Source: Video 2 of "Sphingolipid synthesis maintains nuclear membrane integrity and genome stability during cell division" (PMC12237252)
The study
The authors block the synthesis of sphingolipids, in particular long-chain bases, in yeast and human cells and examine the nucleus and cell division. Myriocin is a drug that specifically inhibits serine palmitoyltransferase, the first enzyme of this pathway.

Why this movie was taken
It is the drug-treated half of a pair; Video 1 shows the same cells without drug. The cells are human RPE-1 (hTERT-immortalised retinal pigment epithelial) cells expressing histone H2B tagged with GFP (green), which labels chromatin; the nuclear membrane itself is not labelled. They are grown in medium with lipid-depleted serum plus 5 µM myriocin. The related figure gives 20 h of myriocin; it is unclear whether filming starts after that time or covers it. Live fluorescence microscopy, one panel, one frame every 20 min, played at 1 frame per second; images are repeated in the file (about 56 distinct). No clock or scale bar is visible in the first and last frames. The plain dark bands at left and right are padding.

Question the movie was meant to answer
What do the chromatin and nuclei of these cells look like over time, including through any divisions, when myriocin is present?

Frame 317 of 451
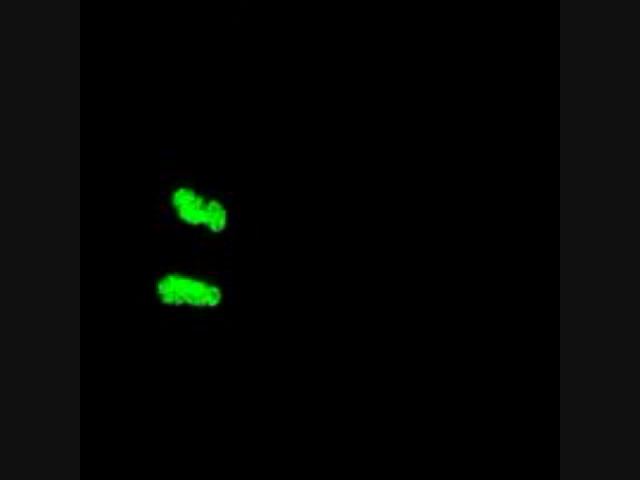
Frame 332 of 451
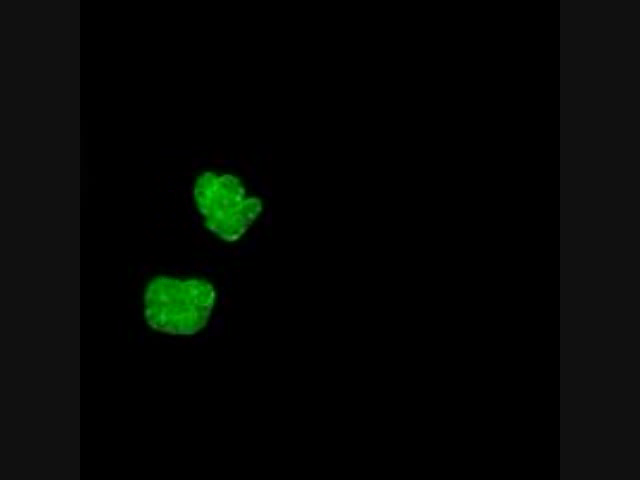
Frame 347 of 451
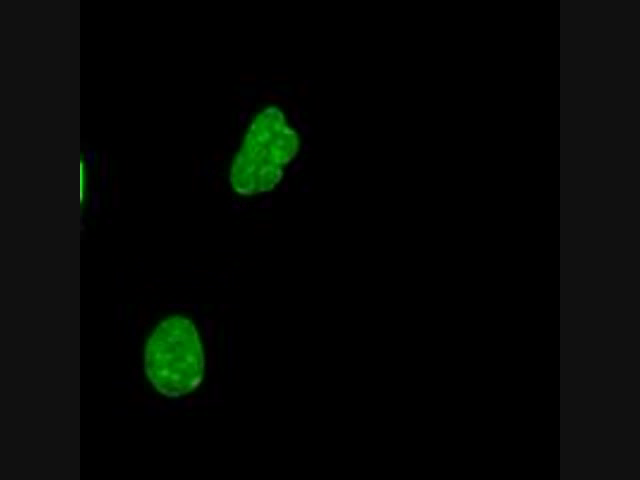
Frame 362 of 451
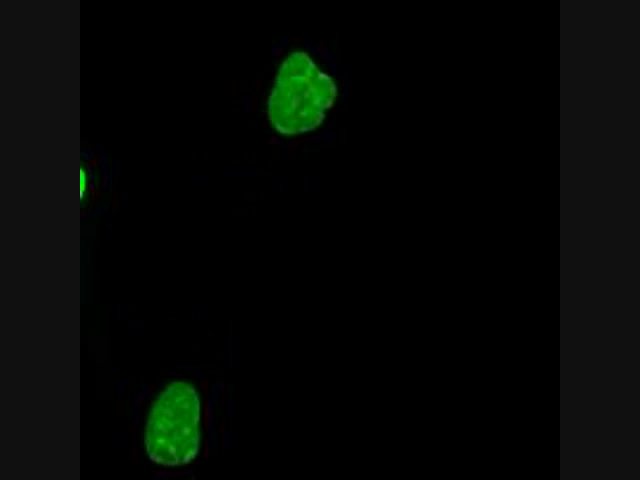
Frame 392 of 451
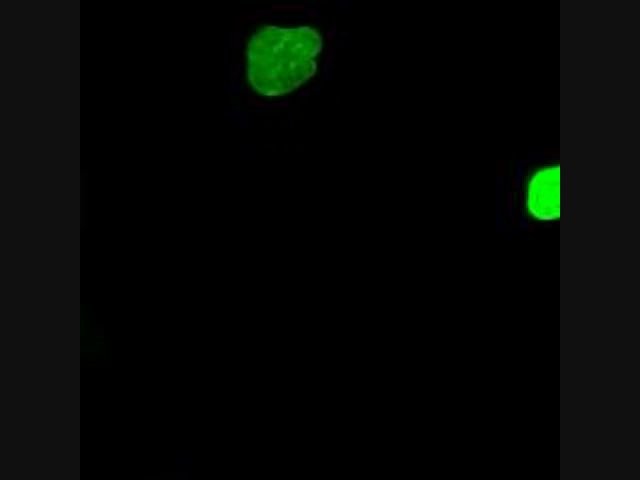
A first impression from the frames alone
The lobes look like rounded, rimmed compartments, raising the possibility of partly separate chromosome enclosures rather than a slack folded envelope. Seen: at 332 the daughter consists of several rounded lobes. At 347 to 356 one bulge looks like a small disc with a brighter margin set against the main body. At 362 curved H2B lines cross the nucleus, and at 381 two lobes and a small rimmed bud stand off it. Established: when membrane enwraps a loose rather than a cohesive chromosome mass, as when barrier-to-autointegration factor is lost, nuclei become multilobed or multimicronucleated. Inference: membrane may have entered between chromosome groups at mitotic exit, leaving internal partitions. The notes favoured excess surface folded inward, which predicts the same outlines but no septa.

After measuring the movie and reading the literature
Lobed daughter nucleus: no sign of walled-off chambers
After the one division filmed in a sphingolipid-blocking drug, one of two daughter nuclei is bumpy; its chromatin shows no distinctive sign of sealed compartments, but no membrane was labelled, so thin walls between the bumps are untested.

Are the bumps on one daughter nucleus in myriocin separate chambers? The tests that would decide, a membrane label or bleaching of a nucleoplasmic protein, are absent and cannot be run on this file. What exists is one lobed nucleus of two daughters from one treated division, against two daughters from one untreated division.

The bumps are real. Over five consecutive 20-minute images the upper daughter has four or five sharp indentations and circularity 0.75-0.85; its sibling has two shallower ones. The lobing does not steadily resolve: circularity falls again to 0.80 near the end. Circularity alone separates poorly, since the sibling matches the lobed daughter at 369 and one of two untreated daughters dips to 0.75.

The internal details are not distinctive. The "disc with a brighter margin" is a bulge with two bright patches at its base. Peak edge brightness resembles that of smooth nuclei, although at 384 more sectors are edge-bright than elsewhere. A bright bar crosses the upper lobe, but equally strong lines run through smooth and untreated nuclei. Neck dips of 0.07-0.20 fall within random lines through smooth nuclei, with the right lobe in the upper part of that range; an artificial 25% seam is itself poorly detected. Thin or tilted walls therefore remain possible.

The chromatin mass that becomes the lobed nucleus is already cleft at anaphase/telophase, while its partner is smoother. But both untreated masses were indented too and rounded within 20 minutes, so only one of three indented masses stayed lobed. In Fig. 8e a smooth bar-like daughter also becomes irregular later. Inheritance from chromosome arrangement is thus a lead at about 40%, and slow smoothing under the drug is untested.

The paper's lamin B1 slice of another, more severe myriocin nucleus shows lamin around each lobe and short streaks from the clefts that end before meeting (Fig. 6c). That favours clefts around a connected interior, in one fixed plane. Multilobed nuclei also arise during G2 arrest in lipid-depleted medium (Fig. 7f), so wrapping at mitotic exit is not needed for such shapes.

The source already reports and plots post-mitotic irregularity (Fig. 8e,f). In the nearest outside work, reversine gives lobulated nuclei, while BAF depletion alone did so in some lines and not in one; lobes are no signature of BAF-type failure. Best reading: one connected nucleus with clefts (about 75%), ordinary for this paper, with little left as new.

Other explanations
1. Partly separate chromosome enclosures, complete or incomplete septa (about 10%). For: cleft mass at telophase; neck dips of 0.18-0.20 and four bright-edge sectors at 384; misaligned chromosomes after SPTLC1/2 knockdown (Fig. 9h); a small separate body beside a neighbour in this movie. Against: these values overlap smooth nuclei; no body detached from this nucleus; incomplete lamin streaks. H2B here cannot exclude a thin or tilted septum.

2. Slack or excess envelope folded after mitosis, independent of chromosome arrangement (about 25%; overlaps with the connected-nucleus view). For: bars and cleft streaks fit folds; multilobed nuclei also occur in late-G2-arrested cells in lipid-depleted serum (Fig. 7f,h); indented control masses round up, so early shape is not sufficient. Against: clefts precede the lobes here. The authors also argue for too little lipid.

3. Ordinary post-mitotic irregularity, no drug effect in this cell (about 15%). For: 1 of 2 control daughters dipped to 0.75; Fig. 8f distributions overlap heavily; one division per condition. Against: 4-5 sharp concavities lasting over 80 min.

4. Projection, denoising or compression making the rims (likely for the rim impression only). For: Denoise.ai was used; block edges are visible; similar lines occur in smooth nuclei.

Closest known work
Nearest: PMC12237252 (source; passages and figures opened). Same drug, cells and post-mitotic irregular nuclei, with lamin imaged in a fixed lobed nucleus. Left as new: only that, in 1 nucleus, the lobes were preceded by a cleft anaphase mass, which 2 of 2 control masses show need not produce lobes. That is too little to count as a finding.

PMC13258145 (passages read): reversine gives micronucleated and lobulated nuclei in BJ-5ta cells; BAF depletion alone did not there, but did in other lines. Same: lobed nuclei after faulty mitosis. Differs: no lipid block.

PMC12157408 (passages read): CTCF loss lowers nuclear circularity 1.5 h after anaphase; it cites Fonseca 2019 for misalignment persisting into nuclear reformation. Fonseca 2019 was not opened.

PMC8035210 (passages read): multinucleate compartments after CENP-E inhibition; true compartments, unlike anything shown here.

PMC11835388 (passages read): describes BAF cross-bridging, citing Samwer 2017. PMC5638020 (Samwer 2017) could not be opened.

PMC10308086 (opening only): excess lamina area sets nuclear shape.

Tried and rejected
Rim test by sector: no distinctive maximum, though four sectors exceed 1 at 384. Ridge strength: lobed nucleus within the range of sibling, mother and control. Neck dips: within random chords, but the right-lobe values are high in that range and the test is weak. My first neck lines missed the 339 lobe and were redrawn. Dropped from my first draft: that the lobes steadily flatten (circularity falls again to 0.80 at 429-444), and that anaphase shape is the main source at 60%. Video 3 and 4 thumbnails were too coarse. Integrated H2B differs by 3-7% between daughters at 339 and 354 but 17% at 369 (437k vs 373k); not a DNA count. Near-saturated bright neighbours were not used as texture references.

